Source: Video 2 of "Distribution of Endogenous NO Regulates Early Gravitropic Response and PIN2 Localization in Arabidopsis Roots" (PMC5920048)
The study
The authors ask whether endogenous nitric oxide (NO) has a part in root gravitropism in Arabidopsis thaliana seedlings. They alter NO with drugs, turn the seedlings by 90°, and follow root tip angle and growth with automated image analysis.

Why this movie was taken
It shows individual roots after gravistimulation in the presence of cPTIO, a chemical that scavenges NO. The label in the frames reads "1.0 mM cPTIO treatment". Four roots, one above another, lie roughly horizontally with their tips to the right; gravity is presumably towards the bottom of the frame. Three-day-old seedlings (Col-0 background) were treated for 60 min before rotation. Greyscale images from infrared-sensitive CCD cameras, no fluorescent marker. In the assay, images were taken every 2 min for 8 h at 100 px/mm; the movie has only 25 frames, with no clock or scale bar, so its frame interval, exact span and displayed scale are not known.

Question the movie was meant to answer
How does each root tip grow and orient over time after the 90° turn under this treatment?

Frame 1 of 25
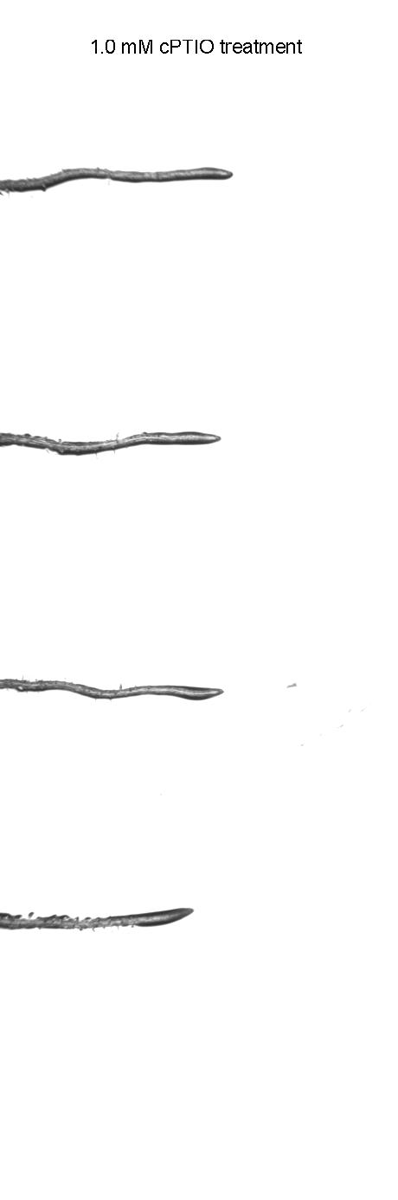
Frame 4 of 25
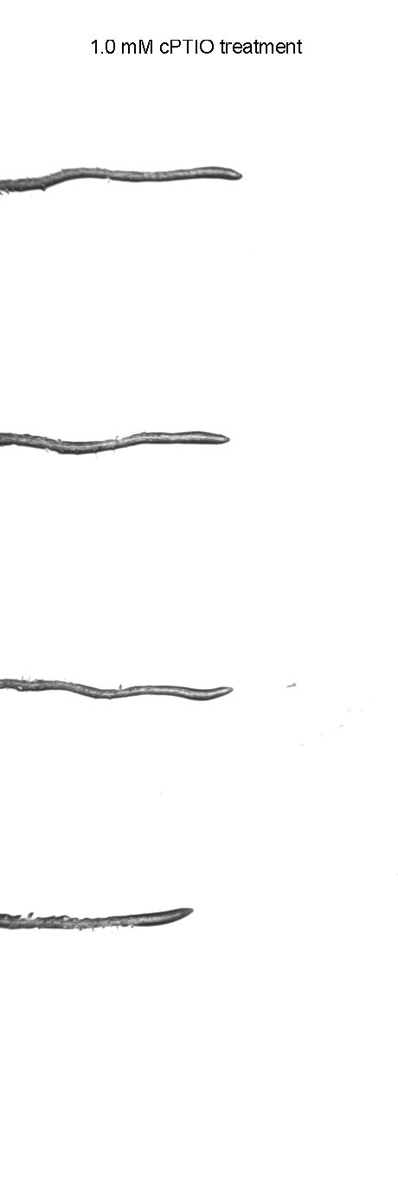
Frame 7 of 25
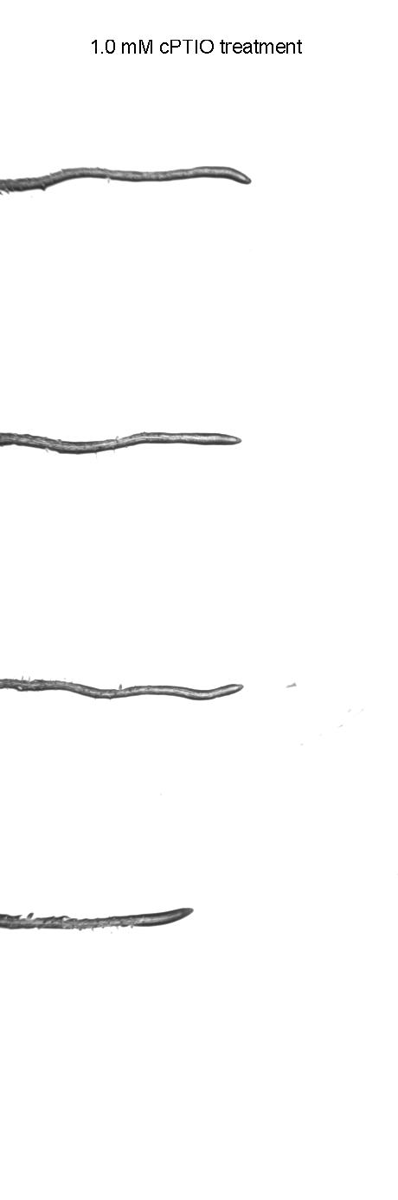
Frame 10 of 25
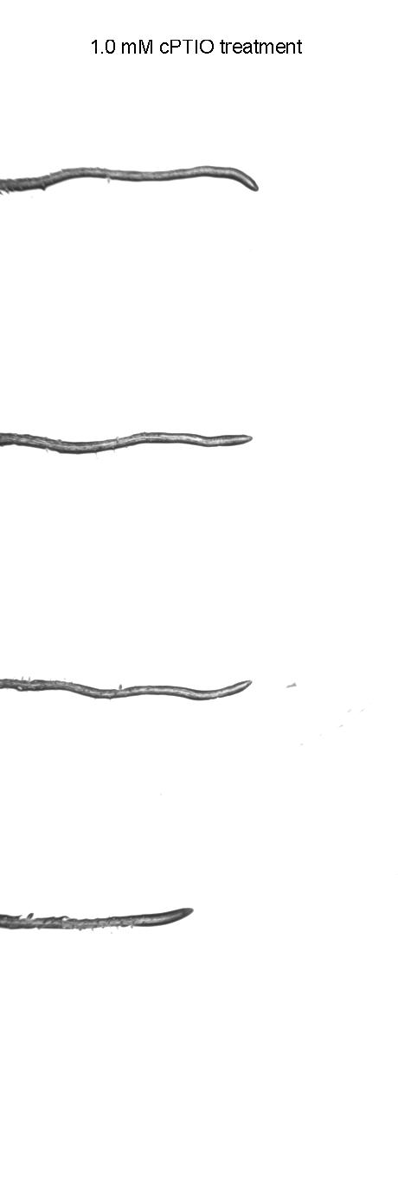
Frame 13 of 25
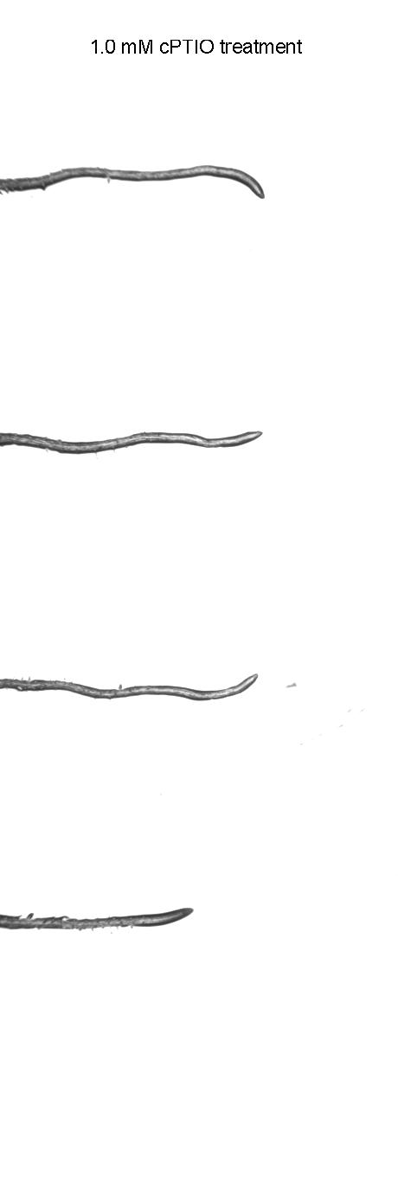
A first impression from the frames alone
The hair-free zone lengthens as the root grows because no new hairs appear. Seen: in the close-up of the top root, the most apical clear projection stays on the same piece of tissue. The smooth stretch ahead of it grows from roughly 11 to roughly 16-17 root widths, and no new projection becomes visible. The second and third roots also add smooth tissue, and the stalled root carries hair-like projections close to its tip. Established: in a steadily growing Arabidopsis root, new hairs normally emerge at a roughly constant distance behind the tip, so the hair front should follow it, and NO and auxin are both reported to promote hair formation. Inference: scavenging NO may have stopped hair initiation in tissue that still elongates, which would be a second effect beside the directional one. Maturation may instead lag behind growth, or short hairs may be unresolved or hidden in profile.

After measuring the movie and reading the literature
Hair front halts while nitric-oxide-scavenged roots grow
In seven of seven growing roots bathed in a chemical that removes nitric oxide, no new root hairs became visible on the newly grown part, whereas two of four untreated roots sprouted clear new hairs there.

A growing Arabidopsis root normally carries its hair front along behind the tip (established knowledge). Do roots in the NO scavenger cPTIO?

What would decide the cause is missing: no NO donor was added back, no spent scavenger was used, and the new epidermis was not imaged. The contrast with controls, root by root, is not significant (2 of 4 against 0 of 7, p=0.11).

The observation itself holds. I straightened each root, so that mature tissue keeps its coordinate, and counted outline bumps through time. In the main movie three growing roots lengthen by 65-80 px while their most apical bump stays put; the bare stretch grows from 100-123 to 165-192 px. Video4, also 1.0 mM, repeats it. In 7 of 7 growing roots there is no bump on the tissue that passed 70 px behind the tip, 495 px in all, although their older tissue carries 35 at the start. Late bumps near the old front were all there already.

The method can find new hairs. In control root 4 they first cross 1 px at frame 14 and further out at frame 18, 64-78 px behind the tip, plainly growing by eye. Control root 2 adds two.

Several results pull the other way. Two controls lengthen without clear new hairs. Controls show few hairs even on old tissue, so wetting or agar contact hides many. In cPTIO the bumps on old tissue fall from 35 to 23. In one Video4 root a bump slightly ahead of the starting front rises by frame 8 and then fades, perhaps one early hair. The 0.2 mM movie is uninformative. The best evidence is within roots: late on, 23 old bumps remain visible and none on new tissue.

I infer that 1.0 mM cPTIO stopped or delayed hair emergence, at 0.65. Slower growth alone should bring hairs nearer the tip. Growth does fall at this dose (Fig 1B) and one root stalls, so toxicity remains a possible route. Initiation cannot be told from outgrowth.

The paper does not report this; hairs appear only in a Discussion citation, and Figs 1, 2, 5-7, S1 and S2 do not score them, though Fig S1A happens to show bulges on control but not cPTIO roots. The effect is largely known: cPTIO alone reduces root hair growth in rapeseed (PMC7729517), and Lombardo's Arabidopsis work, which I could not open, may already hold it. What is left as new is the time course.

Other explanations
1. Hidden hairs (agar, liquid film, hairs flat or facing the camera). For: old bumps fall 35->23; control old tissue shows almost no hairs (0-2 bumps per root at 1.0 px) although such tissue should bear them. Against: 23 old bumps remain visible late and none on new tissue; control hairs are resolved. About 0.2 as main cause.
2. Root-to-root variation. For: controls 1 and 3 lengthen 98 and 89 px without clear hairs. Against: 0/7 in two cPTIO movies, and all seven were hairy earlier. About 0.1.
3. General toxicity or slowed maturation at 1 mM: growth falls and one root stalls. Compatible with the best explanation as its cause, and not separable here.
4. Transfer and flooding: controls were handled alike. About 0.05.
5. Splicing or drift: not seen; old bumps hold position within a few px and all consecutive frames differ.

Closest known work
PMC7729517 (opened at passages), the nearest opened: in rapeseed cPTIO alone lowers NO and significantly reduces root hair growth, and blocks nanotube- and donor-induced hairs; Arabidopsis nia1/2 and noa1 mutants are used as genetic support. Same: NO scavenging reduces hairs. Differs: other species for the drug test, no live hair front. It cites Lombardo et al. 2006 (NO as positive regulator of root hair development) and Lombardo and Lamattina 2012; neither was read (remembered ids tried in checks were not in the open collection), and either may already hold the Arabidopsis result. PMC9551039 (opened at passages): NO donor restores hairs in rhd6, the converse. PMC8197844 (opened at passages): 1 mM cPTIO reduces Arabidopsis bending; hairs only as background. PMC3756283 (opened at passages): cPTIO signal disappears within minutes to about 2 h in cell cultures, a caution on sustained scavenging. Left as new: only the time-resolved stranding of the hair front in gravistimulated Arabidopsis roots.

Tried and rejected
A first detector using dark pixels 2.5-9 px outside the root caught long hairs but missed the short bumps of control root 2; replaced by outline residuals. Counts repeated at three thresholds and four boundaries, and every late bump traced back to its starting height. At 0.7 px all four controls have an emergent bump near the tip against 0/7, but two rest on one marginal bump each, so this contrast was not used. A Poisson test was not used, since hairs cluster and visibility changes. The 0.2 mM movie was rejected as evidence. The comparison with the stalled root is weak: it adds no new tissue. An earlier draft said hairs stop within about 1 h and equally in all bending classes; both claims were dropped as untested.

